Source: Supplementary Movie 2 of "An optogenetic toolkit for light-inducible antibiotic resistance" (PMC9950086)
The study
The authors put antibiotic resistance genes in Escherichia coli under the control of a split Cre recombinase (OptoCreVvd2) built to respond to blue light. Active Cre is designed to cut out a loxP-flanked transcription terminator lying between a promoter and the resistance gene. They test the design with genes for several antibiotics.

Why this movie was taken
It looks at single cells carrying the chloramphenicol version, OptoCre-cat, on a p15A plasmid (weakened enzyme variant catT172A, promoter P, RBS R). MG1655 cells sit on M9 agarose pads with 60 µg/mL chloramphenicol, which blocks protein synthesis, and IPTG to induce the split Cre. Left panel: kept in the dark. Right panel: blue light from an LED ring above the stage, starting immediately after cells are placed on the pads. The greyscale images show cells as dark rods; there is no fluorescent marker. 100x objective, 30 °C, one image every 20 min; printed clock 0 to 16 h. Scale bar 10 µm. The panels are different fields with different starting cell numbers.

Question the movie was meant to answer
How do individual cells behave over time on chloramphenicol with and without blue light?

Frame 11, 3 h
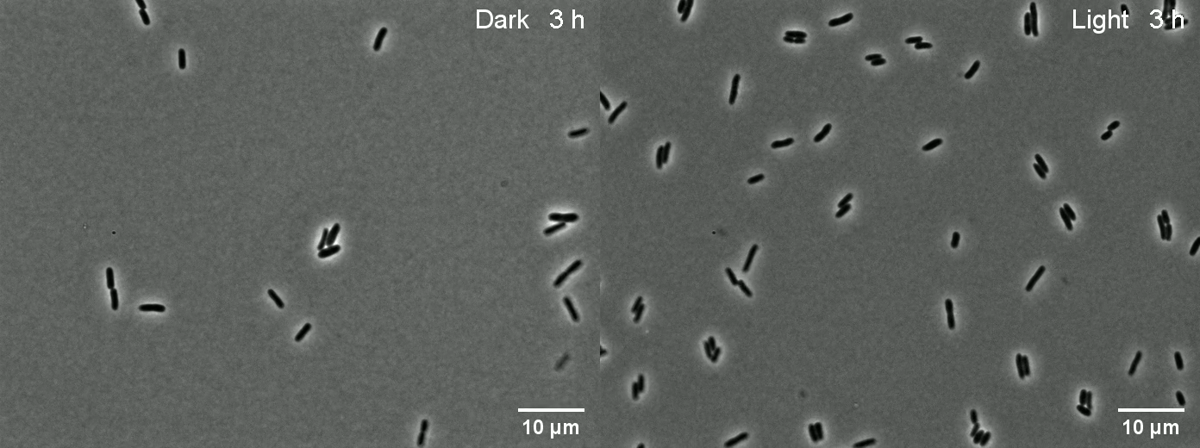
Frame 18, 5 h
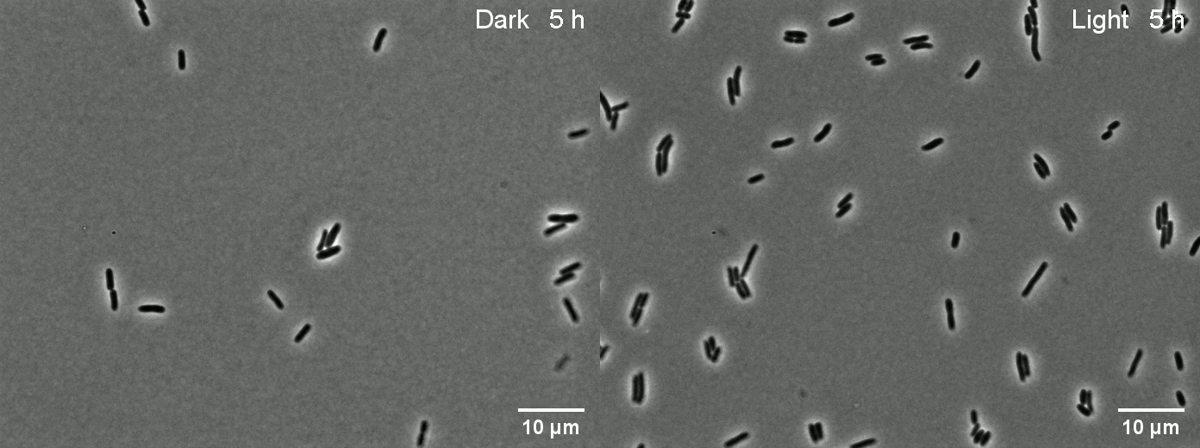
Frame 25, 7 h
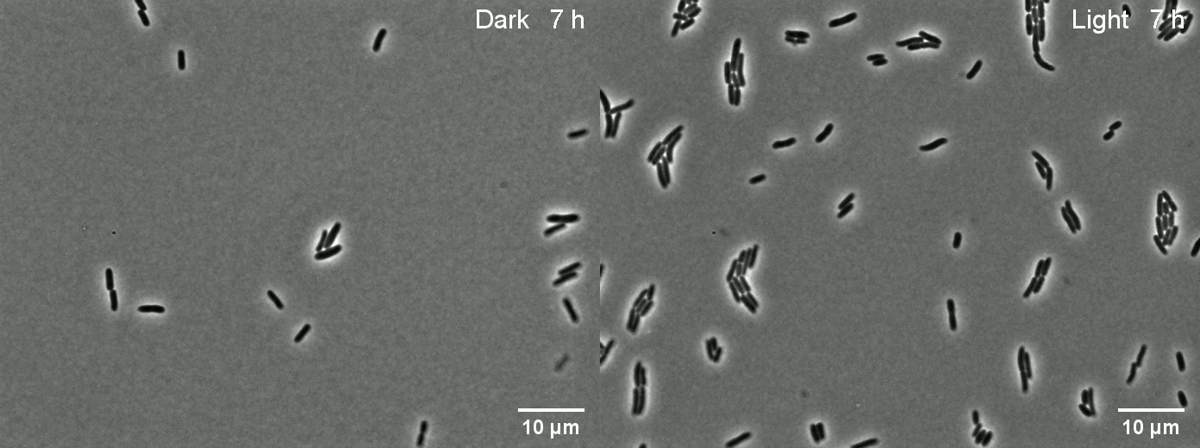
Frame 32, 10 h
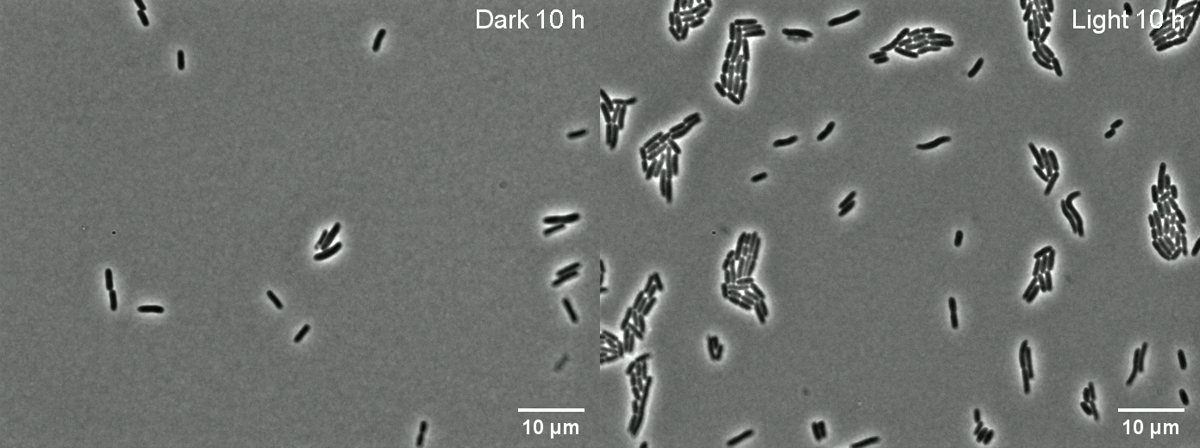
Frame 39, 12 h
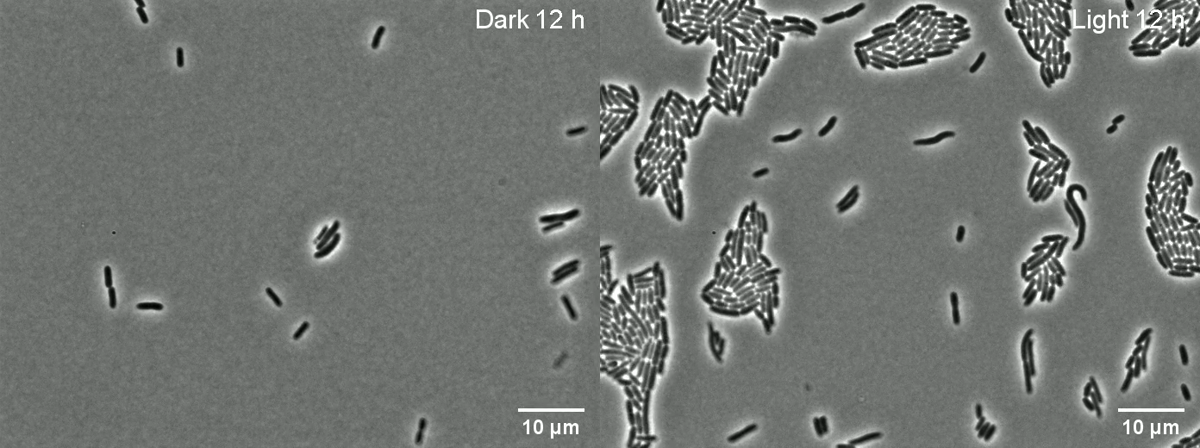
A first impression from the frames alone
A persistent third state: cells that grow very slowly for many hours, neither arrested nor resistant. Seen: besides arrested cells and fast colonies, a minority in both panels keeps lengthening slowly for many hours and reaches neither fate. Late escapers that do switch soon grow about as fast as early ones. Known: CAT expression with growth feedback is expected to give an abrupt choice between growth and arrest. Inference: the slow cells sit between the two states longer than simple feedback would suggest. They may be passing slowly over the threshold, carry a mixture of recombined and unrecombined plasmids, or have a tolerance not linked to CAT.

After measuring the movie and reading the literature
Some drug-stalled bacteria still grow very slowly
On chloramphenicol, 2 of 43 tracked objects (single bacteria or small groups) kept a slow, in-between growth rate from about 1 to 12 hours, which most likely reflects weak leftover resistance; whether this is a separate third state cannot be decided here, and slow cells of this kind are known from other resistance experiments.

What cannot be tested comes first. The decisive comparisons, a strain without cat on the same pads and a reading of CAT or plasmid state in each cell, are not in these movies. My tracking follows objects, some holding several cells.

Slow growth is real. In the dark, object areas otherwise scatter by 0.009 per hour, yet 3 of 13 objects lengthen at some stage. One rod near the edge divides once, and the pair grows at about 0.045 per hour to the end. A fat rod above it speeds up late beside an idle neighbour. In the central cluster a rod lengthens, then turns into a ghost. In the light, the wavy rod nearly triples in area with no division.

Lasting slow growth is rare. Only 2 of 43 evaluable objects stay between 0.03 and 0.09 per hour across all windows from 1.3 to 12.3 hours: 1 of 13 dark, 1 of 30 light. Only the dark one is truly constant; the wavy rod mildly accelerates. The bundle the reader named changes pace.

A separate third state is not established. Between 5 and 9 hours the light objects fall into 17 slow, 1 middle and 16 fast, but other windows give 3 to 13 in the middle, and the preferred number of modes changes. I had first relied on that one window. Late escapers grew no differently from early ones by a fixed rule, but only 5 late ones could be scored.

The best explanation, inferred at about 60%, is weak leftover resistance close to its limit. Without light, both this strain and a control lacking Cre grow in liquid at doses around this one, while wild type does not; Fig. 3 shows lower dark growth in a repeat. Leak therefore does not need recombination, which weakens mixed plasmids without excluding them. The strongest opposing evidence is the kanamycin movie, where 4 of 6 dark objects at least double in area without any cat gene; residual growth unlinked to CAT remains open. Drug clearing by neighbours might help late release, but distance to colonies shows no effect.

The source paper counts first divisions, notes single dark divisions, and displays slow rods in Fig. 5 without comment. The nearest known result is the slow "moribund" class under tetracycline; slow and fast states are also known under chloramphenicol. What remains new is small: two long-lived slow objects in this strain, cause unknown.

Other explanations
(a) Residual growth under drug, not linked to the resistance gene: about 18%. For: slow lengthening on kanamycin (4 of 6 dark objects). Against: kanamycin acts differently and knt leaks too; wild type does not grow at 37.5 µg/mL in liquid, though OD would miss very slow growth.

(b) Mixed recombined and unrecombined p15A plasmids, including dark Cre leak: about 12%. For: gradual ramps in light; the recombination check was on a Cre-free strain, so it does not rule out dark Cre activity. Against: the Cre-free control already resists, and a chromosomal cassette gives a similar appearance. Plasmid state is invisible.

(c) Drug removal by neighbours or pad decay: about 5% for the slow state, more plausible for late release. 7 of 17 initially slow light objects later exceed 0.08/h, onsets at frames 28-44. Against: rate after frame 40 does not track distance to colonies (rho 0.24, p = 0.48, n = 11); dark object 4 speeds up with no colony in view.

(d) Artefact: about 5%. Brightness ramp and drift are real, but flat neighbours and three thresholds argue against them for objects 6 and 13. Pooling growing with idle cells does produce false mid rates; object 13 is a single rod and escapes this.

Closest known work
Nearest: PMC10988634 (passages opened). Tetracycline-exposed tet-resistant E. coli have recovered, arrested and slow 'moribund' cells that later recover or arrest. Same: three visible classes, slow growth near a threshold. Differs: drug, efflux, regulation; slow growth there is transient.

PMC10953537 (passages opened): Cm-resistant E. coli under sub-MIC chloramphenicol show fast and slow growth states. Differs: no light switch.

PMC5189934 (passages opened): CAT cells let sensitive pneumococci grow after about 8 h; precedent for late release only.

PMC10960800: search abstract only, plasmid noise. PMC4059556 could not be opened and is not evidence.

Left as new: one dark object with a steady slow rate for about 15 h, and one light rod slow for about 15 h, in a light-switched CAT strain.

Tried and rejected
My first version said growth rates form two modes. That rested on one window and is withdrawn: mid counts range from 1 to 13 and BIC changes with window and object size. 'Near-constant' was claimed for two objects; it holds for one. The late-escaper claim rested on picked maxima; a fixed rule gives no difference, but n = 5 late. Distance to colonies does not predict late release. Movie 1 light rates were discarded because objects shrank impossibly. Skeleton and Feret lengths were unreliable for sliding pairs. Not run: cat-free, locked-on and plasmid-fraction comparisons, which this paper's movies cannot supply.

